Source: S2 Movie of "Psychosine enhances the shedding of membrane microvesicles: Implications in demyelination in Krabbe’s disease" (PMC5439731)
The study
The authors ask how psychosine, a lipid that accumulates in Krabbe's disease, affects the organisation, fluidity and stability of membranes. They use mouse red blood cells as a simple plasma-membrane model, plus oligodendrocytes and purified myelin, from wild-type and Twitcher (Krabbe model) mice.

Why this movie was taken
It is the vehicle control for a companion movie in which 2 µM psychosine is added on the stage. Red blood cells (wild-type, according to the text) are immobilised on poly-lysine-coated coverslips, labelled with BODIPY-sphingomyelin (a fluorescent lipid inserted in the plasma membrane, shown in grey) and exposed to DMSO only. Single panel, live confocal microscopy, 63x oil objective, one image every 5 min for 60 min (about 13 distinct images, each repeated in the file). No clock, scale bar or treatment label is visible in the frames supplied; the identification rests on the caption and file order.

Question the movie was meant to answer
Do the outline, surface or labelling of red blood cells change during an hour of imaging with vehicle alone, and if so, how and when?

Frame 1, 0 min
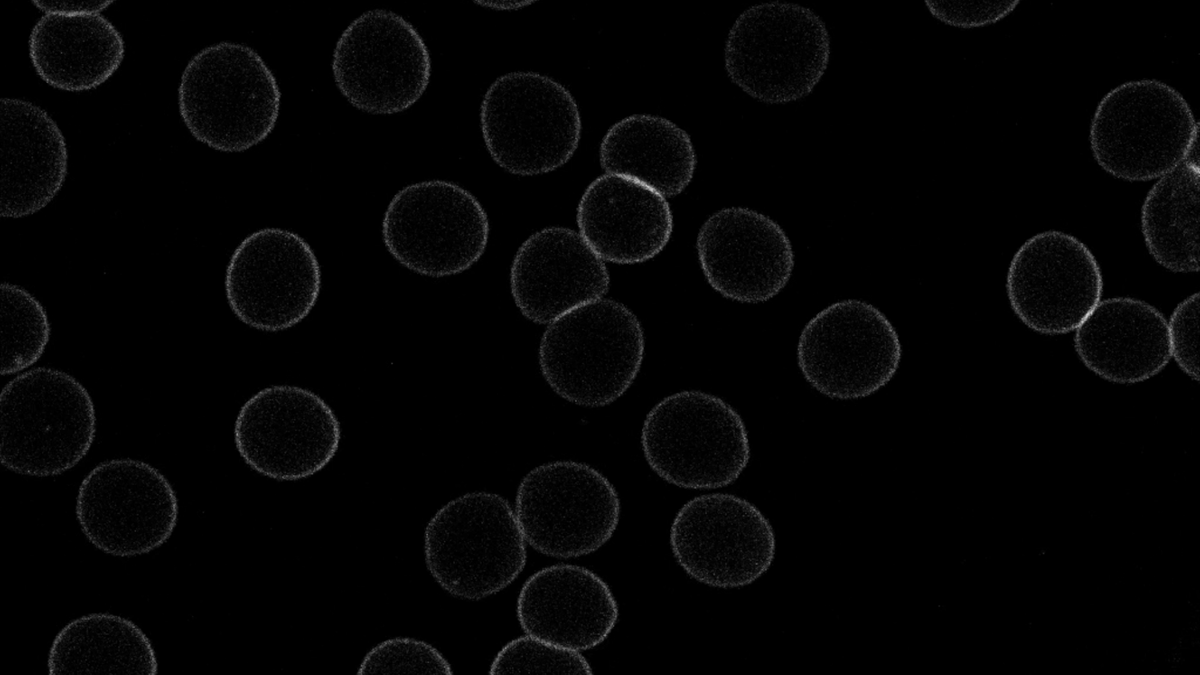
Mature mouse red blood cells have no nucleus or internal organelles, so nearly all their lipid lies in one plasma membrane, which is tethered from beneath to a spectrin-actin skeleton. That skeleton gives the cell its elasticity and resists the budding off of membrane, while the balance of lipid area between the two leaflets helps set the contour. From other work, lipids that expand the outer leaflet can push red cells toward spiky echinocytes and vesicle shedding. Psychosine, a single-chain, positively charged sphingolipid, could plausibly act this way. Here the cells receive only DMSO, so the movie tests whether the solvent, the adhesion to poly-lysine, the probe or the repeated illumination disturbs the membrane.

At the start the membranes look intact and unstressed: BODIPY-sphingomyelin traces a thin, continuous rim around each cell, and the outlines are smooth and round to slightly oval, without spicules or buds. The faint interior signal probably comes from membrane above and below the optical section. Neighbouring cells flatten against each other, and their contacts shine brighter, most simply because two labelled membranes lie side by side there. A few cells carry small bright spots, perhaps probe aggregates or local membrane folds, which are already present at this first time point.

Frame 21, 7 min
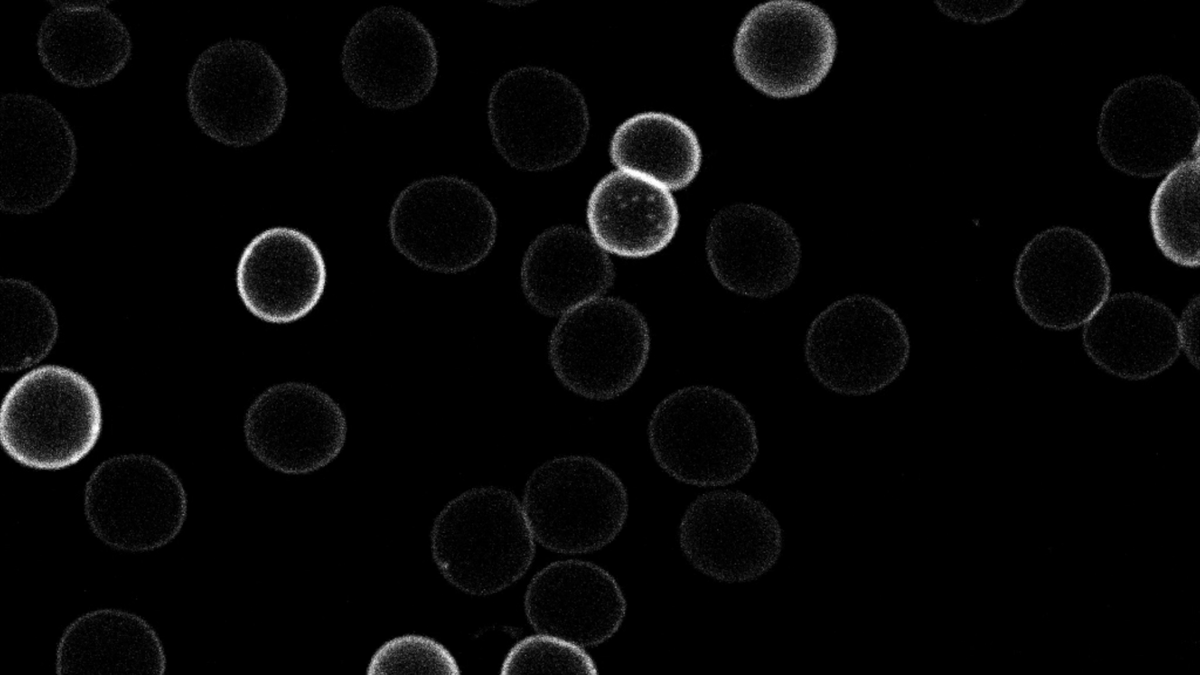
A minority of the red cells have switched abruptly to a new state: about eight scattered cells now show a BODIPY-sphingomyelin rim roughly three to six times stronger, while the others have dimmed by about a third, through bleaching, focus or both. The affected whole cells are 4-9% narrower but remain smooth, without spicules or buds, so this does not look like echinocyte formation or shedding. Some still-dim cells have also narrowed by a few percent, whereas others have not.

The all-or-none pattern, cell by cell, argues against a general change in focus or gain. My best guess is haemolysis. Haemoglobin strongly quenches fluorophores that emit below 600 nm (PMC2582953), so a cell that leaks it could become a brighter ghost; light-induced damage through the probe, or adhesion stress, could start the leak. Swelling toward a sphere before lysis would explain the lost width. Extra probe uptake by altered membranes is an alternative, and haemoglobin is not imaged here.

One cell of a brightened touching pair also shows several small spots, perhaps membrane folds or vesicles. Even under vehicle, then, individual cells do change.

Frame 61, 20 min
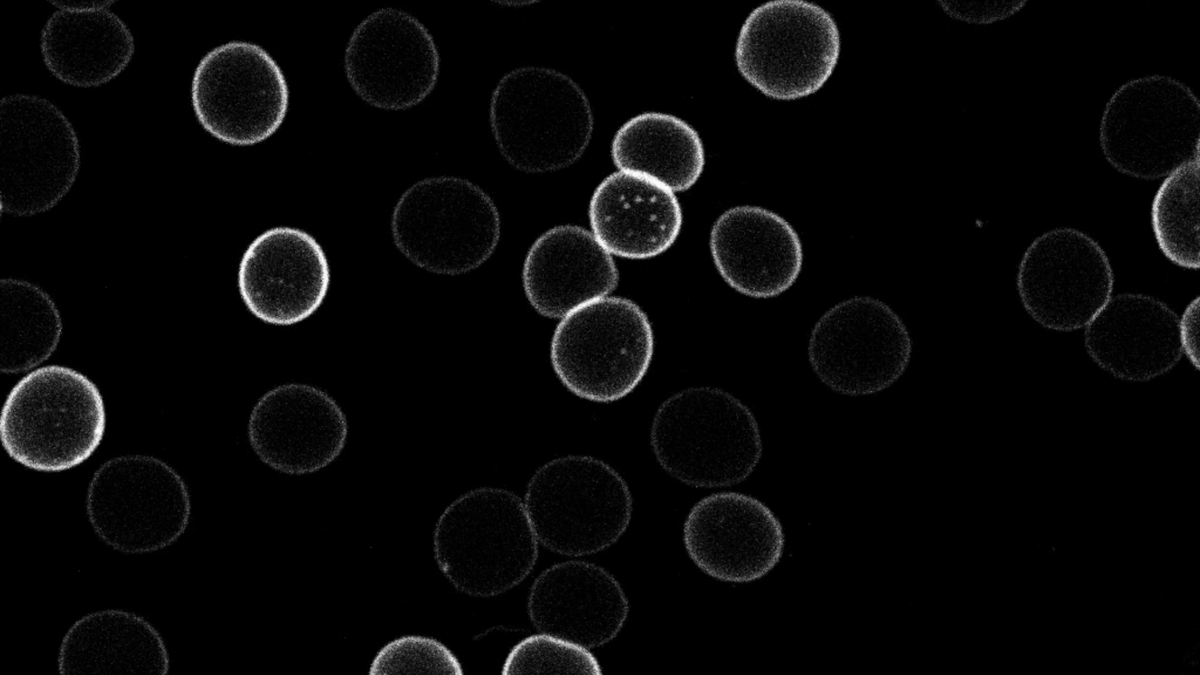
More red cells make the same abrupt switch: about six previously dim cells now show a strong BODIPY-sphingomyelin rim, all of them still dim at 13 min. The earlier bright cells stay bright, so nothing reverses. Two of the new cells form a chain with the bright spotted cell, but others switch in isolation, so contact is not required. Each cell probably crosses its own threshold, as expected if damage accumulates and older or weaker cells fail first. Haemolysis still fits, but a membrane made permeable could also admit probe to its inner leaflet.

The narrowing begins before the brightening. The five whole new cells are 3-6% narrower than at the start, and most of that width was already lost at 7 or 13 min, while they were dim; several cells that remain dim have instead widened by 2-4%. A flat cell that swells toward a sphere loses width, so these cells were probably rounding up before the membrane gave way. Outlines stay smooth.

The spots in the spotted cell have sharpened, and fainter ones appear in a few other bright cells. They probably mark local membrane folds or inward vesicles, though a brighter membrane would also make existing spots easier to see.

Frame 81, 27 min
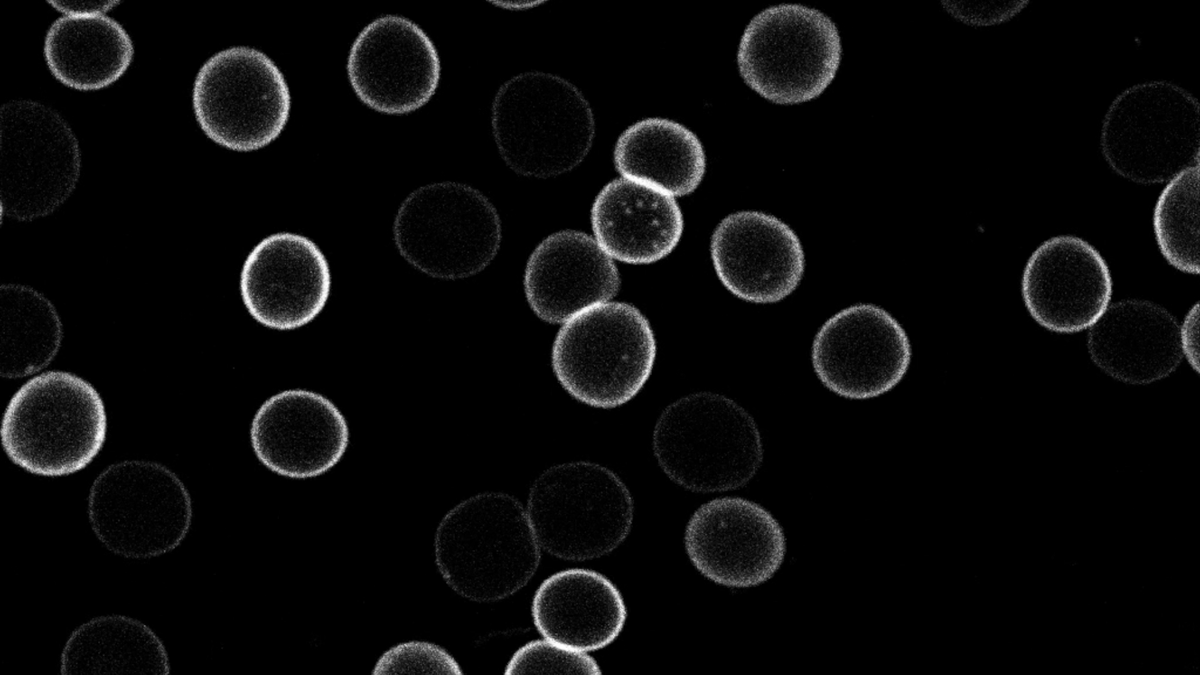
The red cells keep crossing into the bright state, and most of those in view have now done so. Six whole cells that were dim at 20 min now have strong BODIPY-sphingomyelin rims, while about a dozen remain dim and no cell has reverted. Contact is not sufficient either: one dim cell touches two bright neighbours yet stays dim, so the trigger probably lies in each cell's own resistance to accumulating damage.

All six new cells are narrower than at 20 min, by 3-8%, while most dim cells keep their size within 1%. Long-bright cells also measure 1-4% narrower in this softer image, so focus accounts for part of the loss, but not for the largest changes. This fits haemolysis: red cells that become spherical before lysis lose visible diameter in other work (PMC10969559). Cell volume is not measured here.

Outlines remain smooth, without spicules or buds. Some earlier bright cells have softer, slightly weaker rims, perhaps from bleaching or a small focus shift; the spotted cell's spots persist but are less crisp.

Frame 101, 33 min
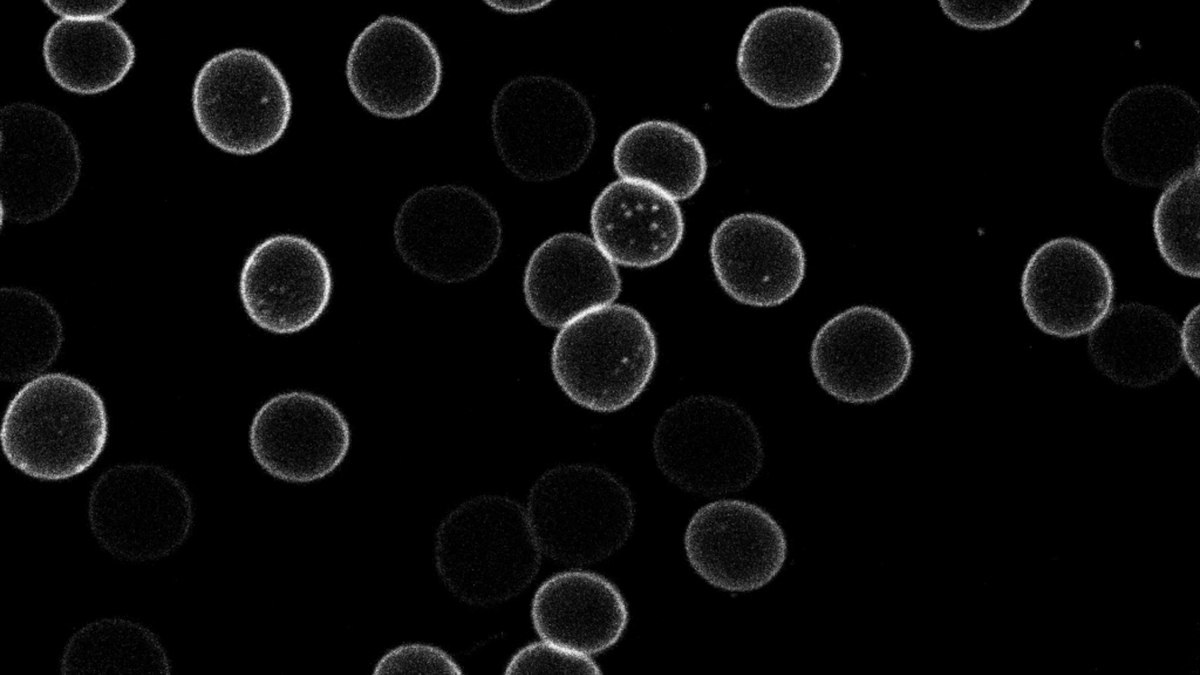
The wave of switching has nearly paused. Only one more red cell, cut off at the top edge, has gained a strong BODIPY-sphingomyelin rim, against six whole cells in the previous interval. About eleven others remain dim, and no cell has reverted. If each cell has its own tolerance for damage, the fragile ones may have mostly failed, leaving a sturdier remainder, though one interval is too short to prove a plateau.

Small spots now stand out in several bright cells besides the original spotted one. Specks on the bare coverslip sharpened too, so a small focus shift probably revealed many of them, perhaps as folds or vesicles near the attached membrane; dim cells show no comparable crop.

The bright rims are crisp again, so the softening at 27 min was probably mostly focus. Whole bright cells now measure 2-5% wider, whereas most dim cells change by about 1% or less. The change is probably partly optical, since a rounded cell's cross-section depends more on focal height, although slight relaxation of ghosts is possible. The bright cells remain about 1-6% narrower than at the start, so the width lost around the switch has not been fully regained. Outlines remain smooth, without spicules or external buds.

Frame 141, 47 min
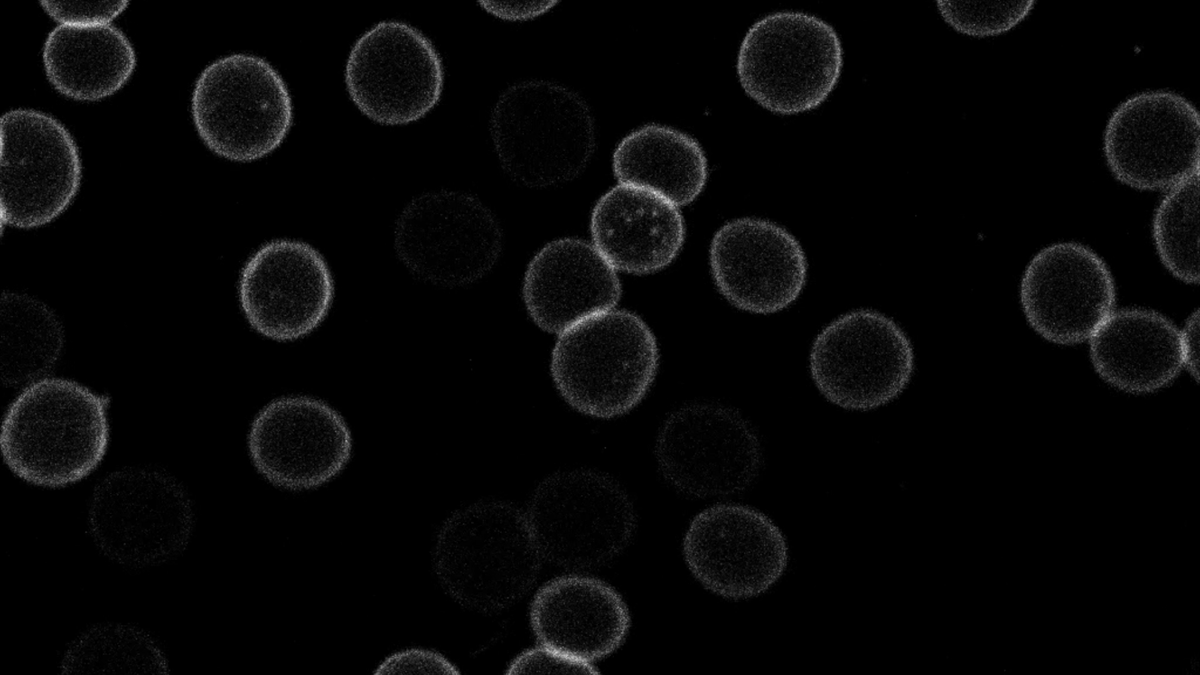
The red cells' switching has resumed after a lull: none completed the change between 33 and 40 min, then three dim cells gained strong BODIPY-sphingomyelin rims by 47 min. So the sturdier remainder I proposed at 33 min was not a true plateau; about eight cells are still dim, and none has reverted. All three new cells touch bright neighbours, including the one that resisted between two of them at 27 min. Contact might raise the risk, but earlier isolated cells switched too, so accumulating damage remains my preferred explanation.

Two of the three gave warning. The one at the left edge held its rim signal while other dim cells faded between 33 and 40 min, so the switch can have a slow prelude. The one between two bright neighbours narrowed by about 3% over the same interval while still dim, again as if it rounded up first.

One long-bright cell at the left edge now carries a small outward projection, the first seen on a smooth rim. It could be a membrane bud or tether, or debris stuck to the cell. Established rims and internal spots look weaker and blurrier, probably from defocus plus bleaching, so this does not show membrane loss. Widespread spicules are still absent.

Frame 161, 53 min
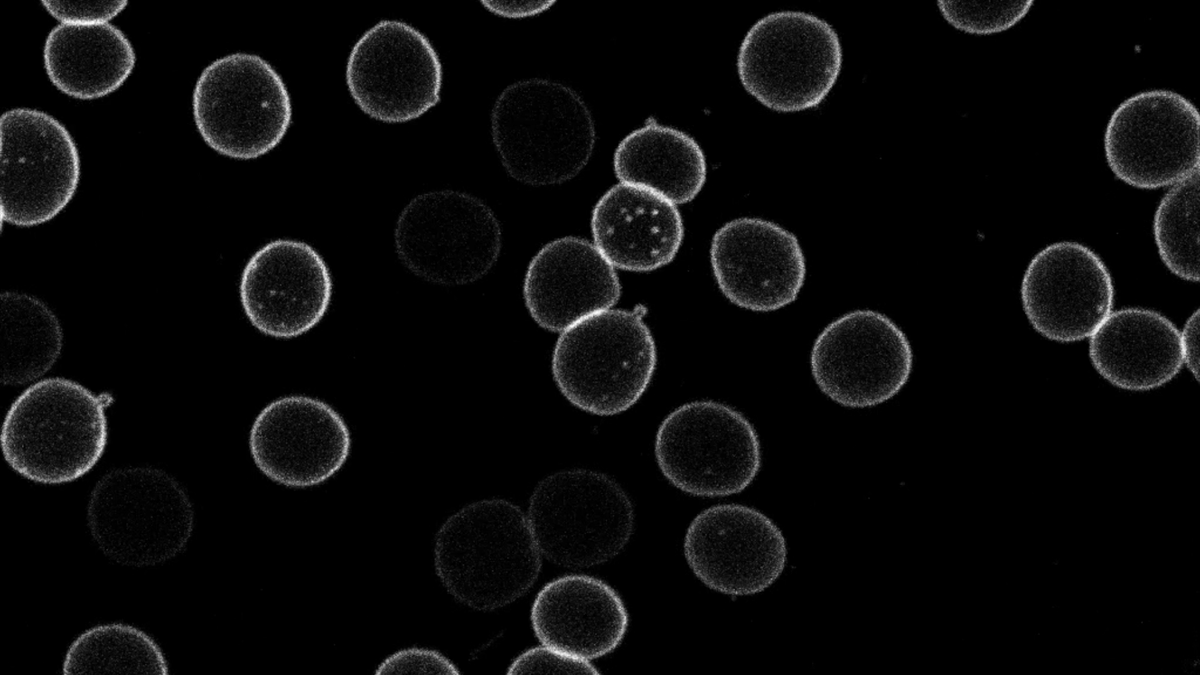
Some of the switched red cells now appear to be budding, so membrane is probably coming loose from the spectrin skeleton. The projection on the left-edge cell resolves into a tiny knob with a labelled rim, which makes debris less likely than I allowed at 47 min. Similar knobs stand out on two cells of the central chain, and one or two other bright cells show small bumps. Focus is sharper, so faint ones could have been missed before, but the larger chain knob had no blurred counterpart at 47 min. None has visibly detached. All are on cells that were already bright, suggesting that budding follows the switch, although dim rims would hide small buds.

Two more dim cells gained strong BODIPY-sphingomyelin rims, leaving about six dim and none reverted. One stands free of its neighbours, so contact remains unnecessary. It is smooth but about 5% narrower than at 33 min, the last sharply focused view before this one, and it already looked narrower at 40 min while dim; the other is cut off at the edge and cannot be sized. Internal spots are crisp again, mostly from refocusing. Vehicle cells therefore remodel locally even without psychosine.

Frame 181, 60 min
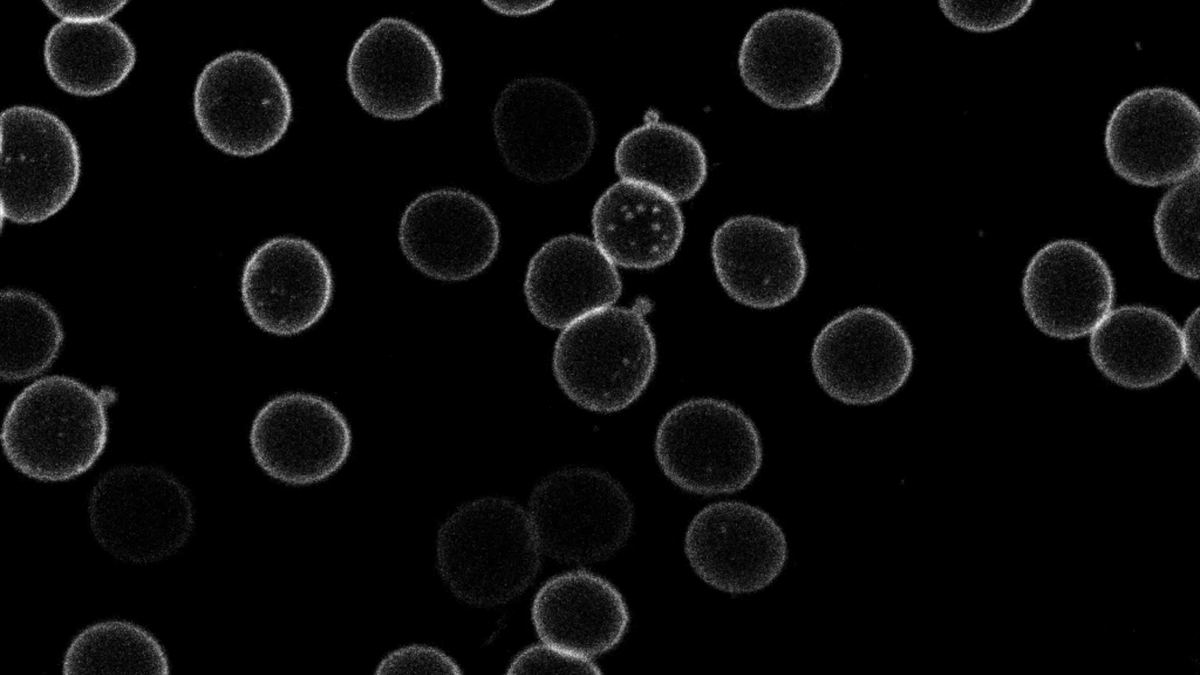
The red cells keep failing one by one to the end of the hour, and membrane already budding from switched cells keeps growing. Two more dim cells, one isolated and one cut off at the left edge, now have strong BODIPY-sphingomyelin rims, leaving four dim and none reverted. The isolated one is about 5% narrower but smooth, so switching apparently needs neither contact nor a bud.

All three established knobs have enlarged. On the chain, the upper has become a rounded bleb on a narrow base with nearly three times its previous projected area, and the lower has roughly doubled; the left-edge knob has grown by about half. Slight defocus could inflate these figures, but not enough to explain the upper one. A small bump also now stands out on the bright cell beside the chain, and the bump on a cell farther up the field is clearer. Lipid is probably flowing into patches that have lost their spectrin anchorage; none has visibly detached.

Vehicle cells therefore do change, through abrupt brightening and later sparse budding, without widespread spicules. Haemolysis from light or adhesion remains my guess, and psychosine's effect must be judged above this background.

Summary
Mature red cells have one plasma membrane, stabilised by an underlying spectrin-actin skeleton. BODIPY-sphingomyelin traced thin, dim, smooth rims in every cell at 0 min. Under vehicle alone, individual cells then switched to a rim signal mostly three to six times stronger: about eight by 7 min, six more by 20 min and six more whole cells by 27 min. Switching nearly stopped from 33 to 40 min but resumed by 47 min, and only four cells remained dim at 60 min. No cell reverted. Touching and isolated cells both switched, so each cell probably has its own tolerance for damage. Many cells narrowed by a few percent before or as they brightened, as a cell swelling toward a sphere would. Haemolysis, with loss of haemoglobin's quenching (PMC2582953), is my preferred guess, but extra probe uptake also fits the brightening.

Outlines stayed largely smooth. A projection appeared on one switched cell at 47 min, and small labelled knobs or bumps on several by 53 min. All three distinct knobs grew by 60 min, probably where membrane had lost skeletal anchorage. None visibly detached.

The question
Yes, the cells change, and the movie answers if and in what order clearly but how only partly. Labelling changes most: cells brighten one by one from 7 min until nearly all have switched at 60 min. Outlines remain round to oval without widespread spicules; switching cells lose about 3-9% of their width, part of which in some images is focus. The surface changes late and sparsely, with one projection at 47 min and distinct knobs from 53 min. Internal spots also stand out, though focus affects them. The file holds ten distinct images rather than thirteen, so if they are 5 min apart the sequence covers 45 min and the times given here are stretched.

The cause is unresolved, because DMSO, light, probe and adhesion act together and haemoglobin is not measured. In the psychosine movie many cells already carry knobs in its first image, with nearly all rims bright, and many knobs become rounded vesicles; budding there is more widespread than here. Its onset is not captured, so one field of each does not measure psychosine's effect.

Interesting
1. Brightening is asynchronous and nearly all-or-none, with narrowing first in several cells; one cell also held its signal while other dim cells faded before it switched. This could be swelling toward a smooth sphere and then lysis, a sequence seen in electroporated red cells (PMC10097772). I am confident of the pattern and moderately confident of haemolysis. Haemoglobin absorption imaging, entry of a fluorescent dextran, Z-stacks for volume, and fields left unilluminated until 60 min would test leakage, swelling and light damage.

2. Visible knobs occur only on cells that had been bright for roughly 20 min or more; recently switched cells lack them. Switching may start slow loss of skeletal anchorage. Confidence is moderate, since dim rims hide buds and few cells bud. Z-stacks with labelled spectrin, and annexin V for lipid scrambling, would test this.

3. One chain cell keeps a cluster of about eight to ten spots in the same arrangement, faint at 7 min and present to 60 min, so they are probably held in place. They could be folds or vesicles at the attached membrane, or sphingomyelin-rich domains, which other work reports on red cells (PMC3046177). Persistence is clear; identity is uncertain. Z-stacks, photobleaching recovery and albumin extraction of outer-leaflet probe could separate these.

